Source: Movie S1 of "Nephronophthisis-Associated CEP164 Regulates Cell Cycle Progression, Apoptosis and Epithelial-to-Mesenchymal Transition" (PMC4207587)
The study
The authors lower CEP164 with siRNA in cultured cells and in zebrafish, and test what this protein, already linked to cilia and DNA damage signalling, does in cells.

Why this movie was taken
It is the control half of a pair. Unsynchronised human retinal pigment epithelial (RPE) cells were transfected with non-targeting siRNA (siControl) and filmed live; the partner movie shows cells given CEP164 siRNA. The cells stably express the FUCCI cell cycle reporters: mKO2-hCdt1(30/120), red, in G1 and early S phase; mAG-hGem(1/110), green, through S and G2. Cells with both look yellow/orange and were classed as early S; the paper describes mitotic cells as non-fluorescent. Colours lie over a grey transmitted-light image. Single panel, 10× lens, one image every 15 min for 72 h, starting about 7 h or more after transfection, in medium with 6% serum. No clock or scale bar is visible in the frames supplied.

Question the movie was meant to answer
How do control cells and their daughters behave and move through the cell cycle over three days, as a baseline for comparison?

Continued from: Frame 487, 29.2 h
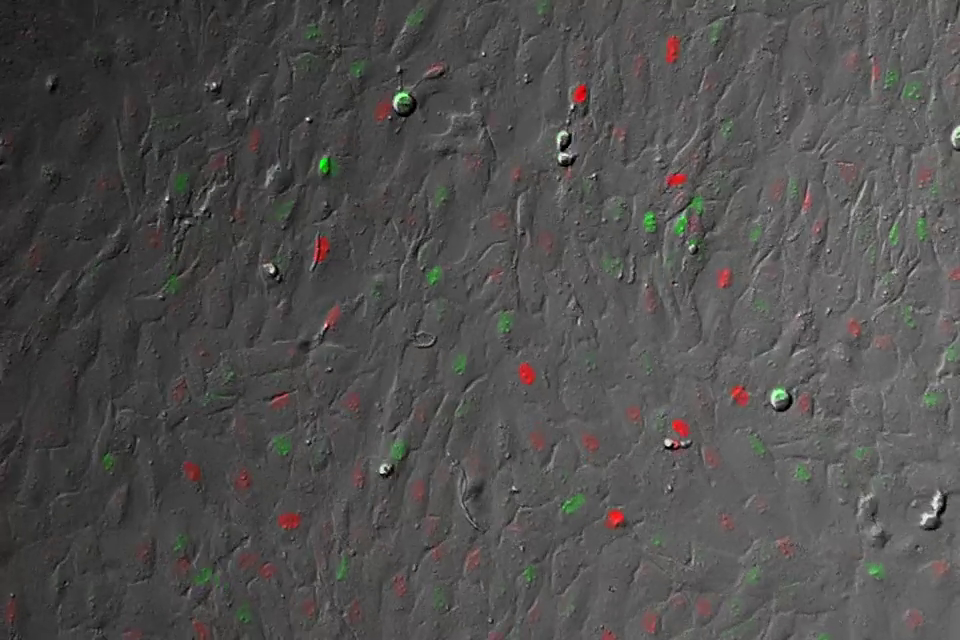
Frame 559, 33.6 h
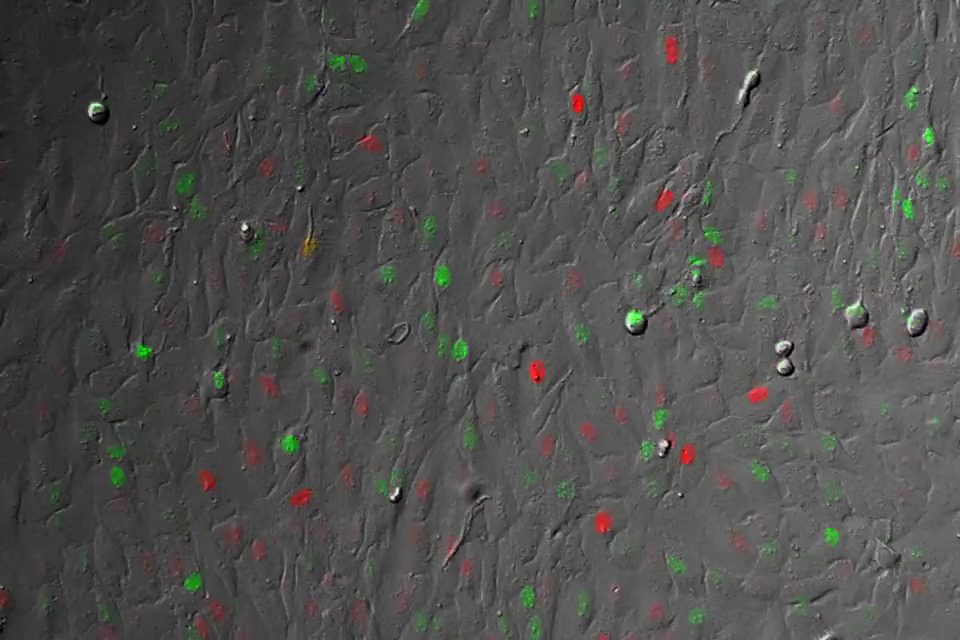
The control cells keep dividing and entering S phase in the continuous layer, so contact inhibition has not yet closed the G1/S gate. Geminin-positive nuclei look more common than at 29.2 h, but nearly every nucleus brightens about 1.8-fold between the images at 30.4 and 30.6 h, so the field-wide dimming lifted and no refilling of S/G2 is shown.

Near the centre, a geminin-positive cell shares that step, then outshines its neighbours as its nucleus becomes compact by 31.9 h, probably as it enters mitosis. Its geminin spreads through the cell as it contracts at 32.2 h, fitting nuclear envelope breakdown; it is round at 32.4 h, a dark pair by 32.6 h and flattening by 33.6 h. A lower cell is round by 31.9 h and a dark pair by 32.4 h.

In the left centre, a long-lived, bright Cdt1-positive cell shows geminin by 30.6 h and carries both reporters at 33.6 h. Cdt1 dims across the field from 32.4 to 33.1 h, but once that passes this cell holds only about half its earlier Cdt1. It is probably in early S, so some bright Cdt1 cells are in long G1 rather than permanent arrest. Several newly rounded cells, one with a plate-like bar, continue the supply of divisions.

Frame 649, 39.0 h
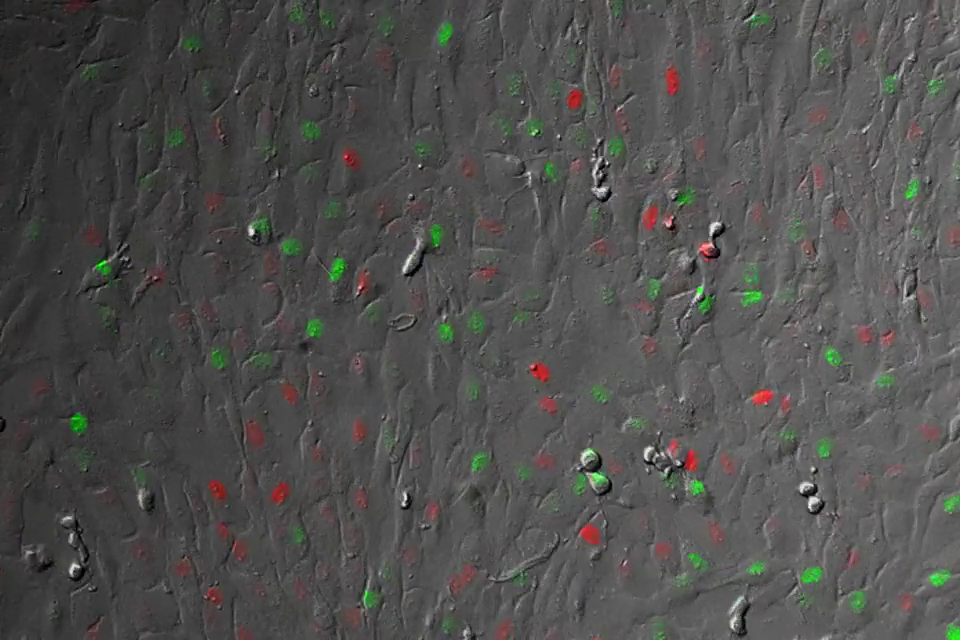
The control cells keep dividing through the crowded layer, with at least ten divisions and geminin-positive nuclei still common, so crowding still permits S-phase entry and mitosis. In the right centre, a geminin-positive cell is flat at 36.3 h, round at 37.2 h and a well-separated dark pair at 38.1 h; its daughters are largely flat by 39.0 h. Mitosis therefore looks as prompt as on the first day. Nearby, a cell with only faint geminin narrows at about 34.1 h and is a dark pair by 34.9-35.4 h, again showing that weak signal can hide a cycling cell.

The dual-reporter cell in the left centre loses Cdt1 signal and is mainly geminin-positive by about 36 h. This supports the early-S reading and fits SCF-Skp2 activity. Several other bright Cdt1-positive cells persist, in long G1 or arrest.

The beaded bodies seen late in the interval are mostly newborn daughters. Above the centre, a cell round and geminin-positive at 38.4-38.6 h becomes a dark, blebbing pair at 38.9 h. At the lower left, two rounded cells divide at 38.4-38.6 h beside an older compact, refractile body that may be dead. Right of centre, another geminin-positive cell divides at 38.9 h over a flat Cdt1-positive nucleus already beside it, which only makes the pair look Cdt1-positive.

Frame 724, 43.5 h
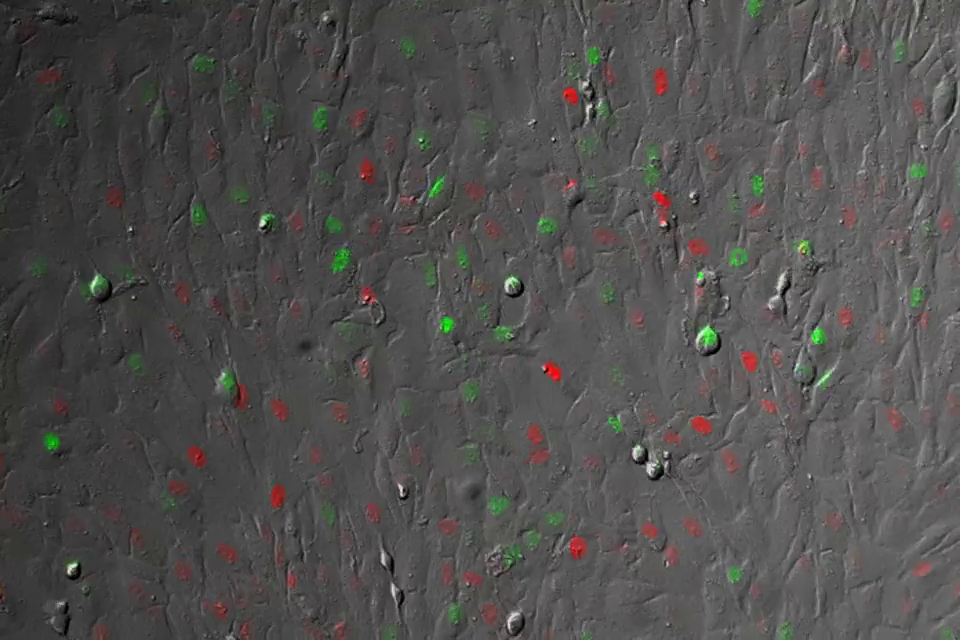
The control cells are still turning over in the crowded layer, and exit from mitosis has not visibly slowed. In the right centre, a cell with weak nuclear geminin at 41.3 h is round and geminin-rich at 41.9 h, a dark, elongating pair at 42.1-42.7 h and nearly flat by 43.5 h. Just above, two touching geminin-positive cells stay out of step: one appears to divide by 42.7 h, while the other is only round at 43.5 h.

In the left centre, a geminin-positive cell rounds by 41.6 h, is a dark pair at 42.1 h and has flattened by 42.8 h. Beside it, a small refractile body associated with geminin persists throughout and never divides. Its geminin forms a rounded patch that extends past the refractile part, so it is more likely debris lying over a flat S/G2 nucleus than a cell held in mitosis, though the two are not clearly separate here.

The blebbing daughters above the centre and at the lower left spread by about 39.7 h, confirming that they survive division. The compact body beside the lower-left pair stays refractile, which favours death or failed attachment.

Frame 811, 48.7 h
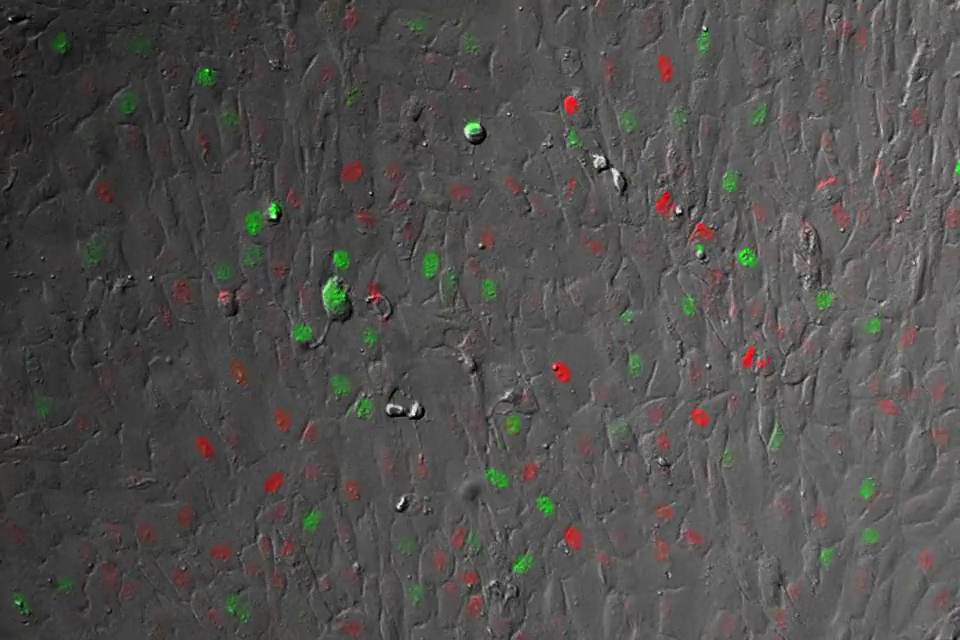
The control cells are still entering and leaving mitosis promptly at the end of the second day, with at least ten dividing. Above the centre, a flat geminin-positive cell at 46.1 h is round at 47.0 h, a dark pair by 47.3-47.9 h and nearly flat by 48.7 h. S/G2 lasts much longer: right of centre, a nucleus with ring-like geminin signal is positive from at least 44.0 h before the signal spreads through its cell at 47.0 h. That cell is round at 47.3 h and a dark pair at 47.6 h, while its close neighbour keeps nuclear geminin to the end of the interval.

In the left centre, a bright geminin-positive cell is swollen at 48.7 h, with signal filling most of its body, probably because the nuclear envelope has broken down before rounding finishes. A rounded cell near the top has a plate-like bar and has kept its geminin, fitting metaphase. Below the centre, a dual-reporter nucleus at 47.9 h is mainly geminin-positive by 48.7 h, consistent with S-phase entry.

The small refractile body in the left centre lies clear of a flat geminin-positive nucleus at about 46.3 h. It is therefore probably a remnant beside a living S/G2 cell, not a cell stalled in mitosis.

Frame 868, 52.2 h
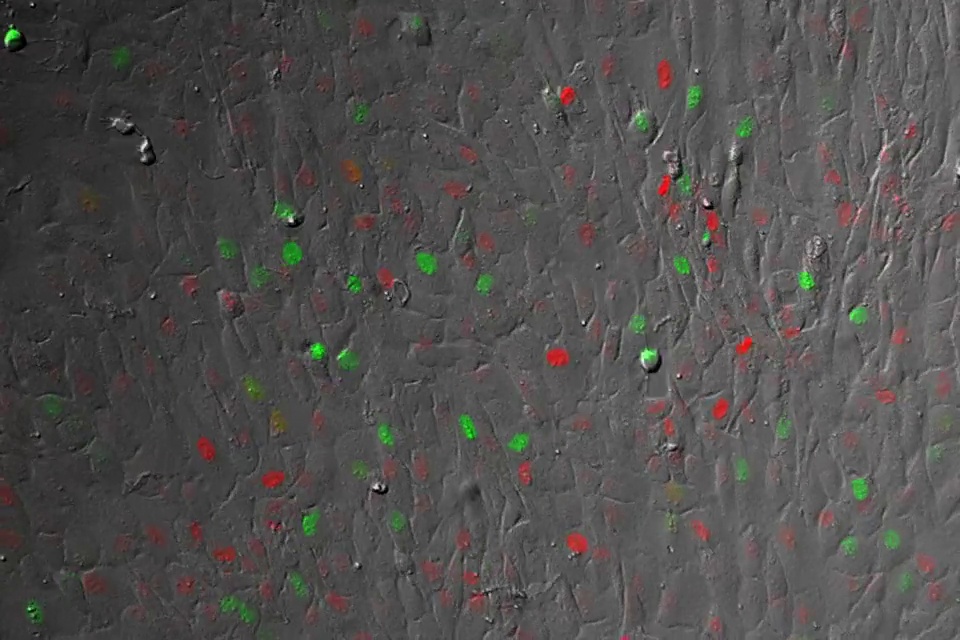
The control cells are still working both ends of the cycle: G2 cells divide promptly while several G1 cells enter S phase, so more than a day in a continuous layer has not shut the G1/S gate. The geminin-positive neighbour of the ring-like cell that divided near 47.6 h, positive for hours, finally rounds at 50.4 h, is a dark pair at 51.0 h and is nearly flat by 52.2 h. The cell swollen at 48.7 h rounds on a tether by 49.3 h and is dark and re-spreading by 49.9 h, supporting the reading of early mitosis. The metaphase-like cell near the top has also divided by 49.3 h.

In the left centre, two Cdt1-positive nuclei take on geminin over about three hours. Cdt1 dims in nuclei across the field around 50-51 h, but after this passes one of the two has lost about half of its Cdt1 signal, fitting APC/C inactivation followed by SCF-Skp2 activity. Above them, a bright Cdt1-positive nucleus also starts gaining geminin from about 50 h, so it was probably in long G1 rather than permanent arrest. Freshly rounded geminin-positive cells continue the supply of divisions.

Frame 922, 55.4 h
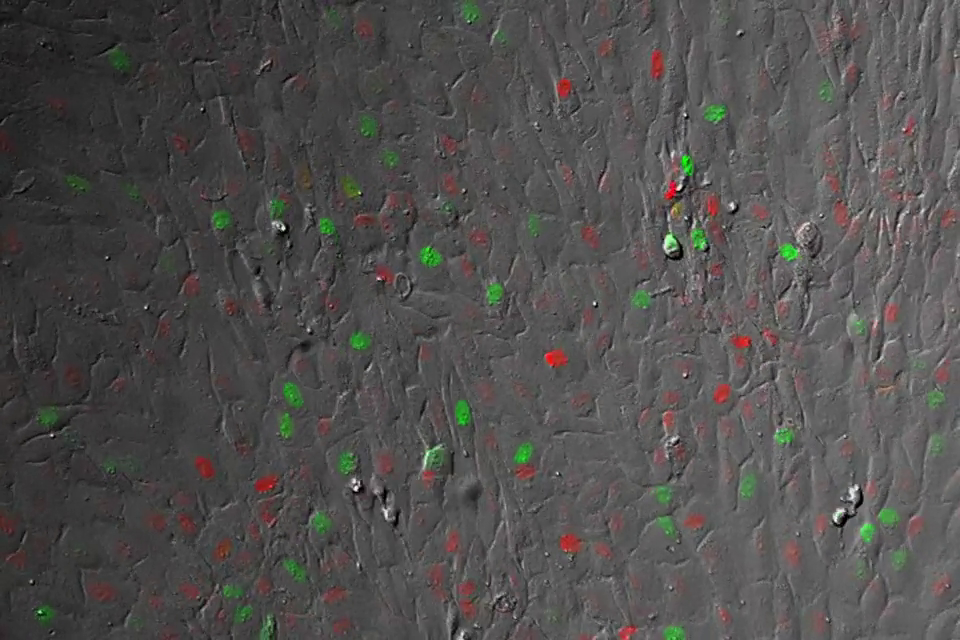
The control cells keep replacing divided G2 cells with new S-phase ones. In the left centre, the two lower dual-reporter nuclei of 52.2 h lose nearly all visible Cdt1 by 55.4 h. In the bright Cdt1-positive nucleus above, geminin overtakes Cdt1, although both are still visible. Two fainter dual nuclei right of centre also shift to geminin. This fits SCF-Skp2 activity after S-phase onset and supports long G1 in that bright cell.

Mitosis remains quick: near the top right of centre, a geminin-positive cell is round with a plate-like bar at 52.7 h, a dark pair at 53.2 h and flat by 53.8 h. Nearby, another cell's nuclear geminin spreads through a still-elongated body at 54.9 h before it rounds by 55.4 h, supporting envelope breakdown before rounding is complete. Two more swollen cells with diffuse geminin probably follow.

The small refractile remnant in the left centre still sits beside a flat geminin-positive nucleus. Just below it, two geminin-positive cells round and divide by 54.6 h, so the debris does not stop nearby cells from cycling.

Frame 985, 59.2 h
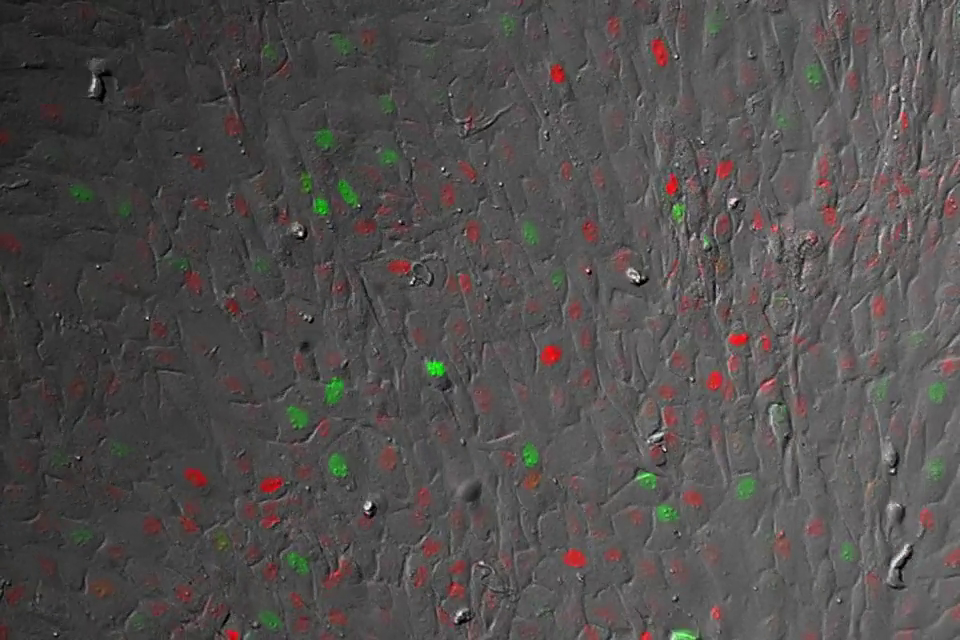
The control cells keep dividing, at least ten in this interval, and Cdt1-positive nuclei become clearly more common by 59.2 h while geminin-positive ones change much less. Daughters accumulating in G1 would produce this; individual Cdt1 nuclei also brighten together after 57 h, through reporter build-up or imaging, so the size of the shift is uncertain and need not reflect contact inhibition.

Near the centre, two neighbouring geminin-positive cells round at 55.8-56.1 h, but one is a dark pair at 56.1 h with daughters flattening at 56.7 h, while the other still holds geminin until it divides by 57.0-57.3 h. Exit timing again belongs to each cell.

Right of centre, a cell is round at 56.5 h and a dark, separated pair by 56.8-57.3 h. One daughter flattens by 57.9 h, while its apparent sister stays compact and is irregular and refractile at 59.2 h, perhaps failing to re-attach or dying.

G1 cells still enter S phase. Two dual-reporter nuclei in the upper left centre and one in the crowded upper-right cluster become mainly geminin-positive, fitting continued Cdt1 destruction.

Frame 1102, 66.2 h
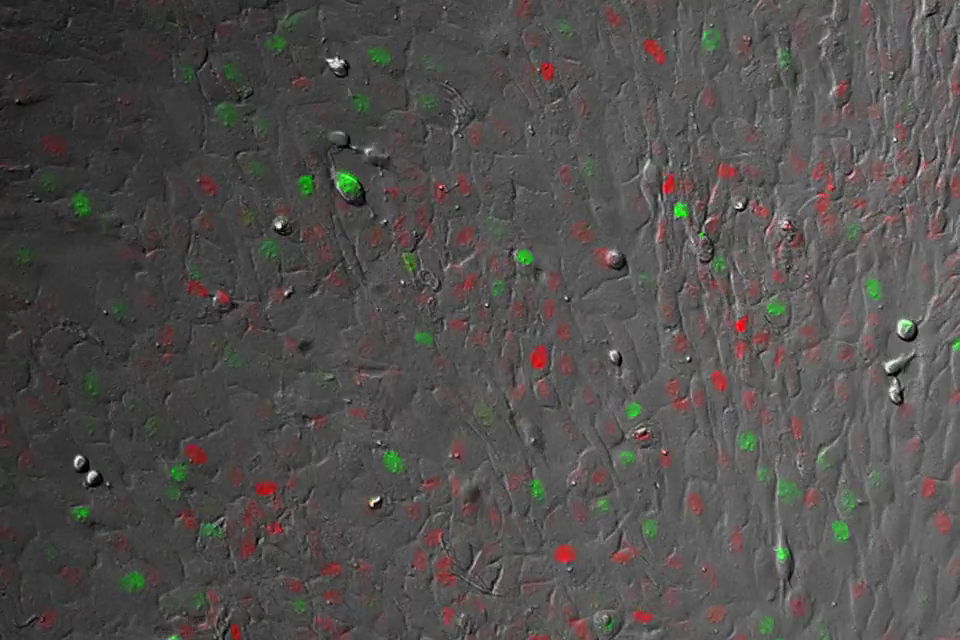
The control cells keep dividing and entering S phase, so crowding has not closed the G1/S gate. Geminin fades over 63-65.5 h, partly because bright cells divide, then almost every nucleus brightens about 1.9-fold in a single image at 66.0 h. That jump is an imaging change, so more visible geminin nuclei at 66.2 h do not show a refilled S/G2 pool.

Below the centre, four geminin-positive cells in a loose row move through mitosis almost together. All are flat at 62.7 h, rounded and geminin-rich at 63.9 h, and dark with separating daughters by 64.6-65.1 h; most daughters are flat by 66.2 h. Shared ancestry with inherited timing could explain this, as could chance, given many earlier unsynchronised neighbours.

Beside the small ring-like body left of centre, a long-lived Cdt1-positive nucleus starts exchanging Cdt1 for geminin near 63 h. Two dual-reporter nuclei near the dividing row finish the same exchange over several hours, fitting SCF-Skp2 activity in S phase. The brightest central Cdt1-positive cell does not change.

Right of centre, the compact apparent sister from 59.2 h never spreads, favouring failed re-attachment or death.

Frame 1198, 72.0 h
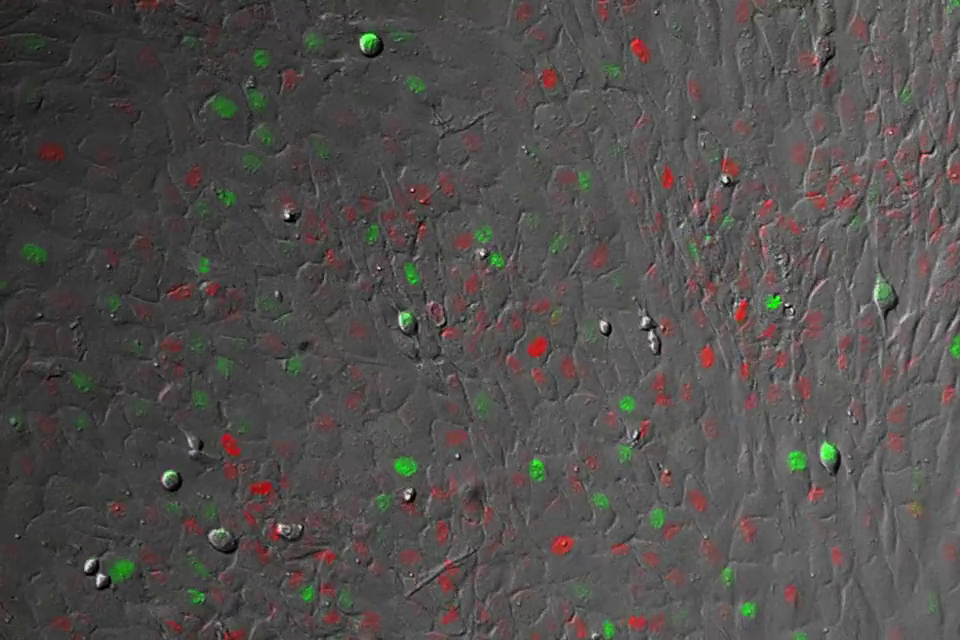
The control cells are still dividing when filming ends at 72.0 h, with no visible slowing of mitotic exit after about two days in a continuous layer. In the lower right, a contracting geminin-positive cell at 68.2 h is round at 69.1 h, and by 70.1 h it has given way to dark, re-spreading daughters. Several cells rounding together there open a small gap, which closes again by about 70.5 h as neighbours and daughters spread. Of two touching geminin-positive cells there, one is contracting at 72.0 h while the other stays flat, so mitotic entry remains each cell's own.

Left of centre, the long-lived Cdt1-positive nucleus completes its switch to geminin by about 68 h, supporting long G1 followed by S-phase entry. The brightest central Cdt1-positive cell never switches, so arrest remains possible.

The compact apparent sister right of centre breaks into granular debris at 69.7-70.0 h, exposing a flat Cdt1-positive nucleus beside it; death is therefore likely, unless that nucleus is its own and it spread late. In the right-hand cluster, a vacuolated, granular body develops by 69.1 h, probably another local death. The baseline is sustained, asynchronous cycling with occasional loss.

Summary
Control RPE cells cycle by alternating two destruction systems. In G1, APC/C removes the geminin reporter while the Cdt1 reporter builds up. In S phase, SCF-Skp2 clears Cdt1 while geminin accumulates, and APC/C then destroys geminin at mitotic exit; these are the known controls of the two reporters (PMC10958192).

At 0 h the cells are subconfluent and rich in S/G2. By 13.4 h division, spreading and probably migration have closed most bare substrate, and by 25.4 h the layer is nearly continuous. Throughout, flat geminin-positive cells round up, keep geminin until about anaphase, become dark pairs within roughly an hour, and re-flatten in about another hour (for example 7.6-9.2 h, 36.3-39.0 h and 68.2-70.1 h). Cdt1-positive cells exchange that reporter for geminin over hours (30.6-36, 49-55 and 63-68 h).

Mitoses are asynchronous but fluctuate, with fewer refractile cells near 21-24 h than at the start or near 36-39 h. The number of visible geminin-positive nuclei is about 70 at both the start and the end. Its apparent falls and recoveries near 29-30.6 h and 63-66 h are largely field-wide dimming, not draining and refilling of S/G2. Visible Cdt1-positive nuclei rise from roughly 35 to about 110 at 48.7 h and 200 at 72.0 h. Even allowing for imaging changes, the growing population therefore has a smaller S/G2 fraction, suggesting longer G1 with crowding. A few cells die or stall.

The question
The movie answers the question partly. It clearly shows control cells entering S phase, dividing promptly and usually producing daughters that re-spread, through to 72.0 h. Good evidence is the mitotic pool at 13.4 h, emptied by 13.9 h; the G1/S exchanges at 49-55 h; and the late divisions at 66.2-72.0 h. Occasional deaths, and one apparent sister that stays compact from 57 h and breaks into debris at about 70 h, show that baseline loss is not zero.

It does not give full cycle length, daughter fate or a death rate, because lineages were not traced, newborn cells are dim and crowding obscures them. Reporter brightness drifts and drops out for the whole field at times, so phase fractions from single frames are unreliable. It cannot show the effect of CEP164 loss without comparison with the partner movie.

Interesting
1. *Variable G1 length.* Some bright Cdt1-positive cells persist for many hours and then enter S phase, while the brightest central one apparently never does. This could reflect differences in p21 or inherited DNA damage. I am confident of the variation, not the cause. Test: track lineages with a CDK2 activity sensor and stain for p21 and 53BP1.

2. *Crowding and G1.* At 72.0 h Cdt1-positive nuclei are dense in crowded patches, especially on the right, yet divisions continue elsewhere. Local contact inhibition, perhaps through YAP or p27, could lengthen G1; serum depletion, gradual reporter build-up or imaging drift are alternatives. Moderate to low confidence. Test: relate local density to EdU uptake, vary seeding density, refresh the medium and include a fluorescence standard.

3. *Geminin persists into mitosis.* Rounded cells, some with plate-like bars, stay bright and darken only near division. Scoring only non-fluorescent cells as mitotic would miss earlier stages. High confidence. Test: add an H2B marker, image every 1-2 min, and use an APC/C inhibitor.

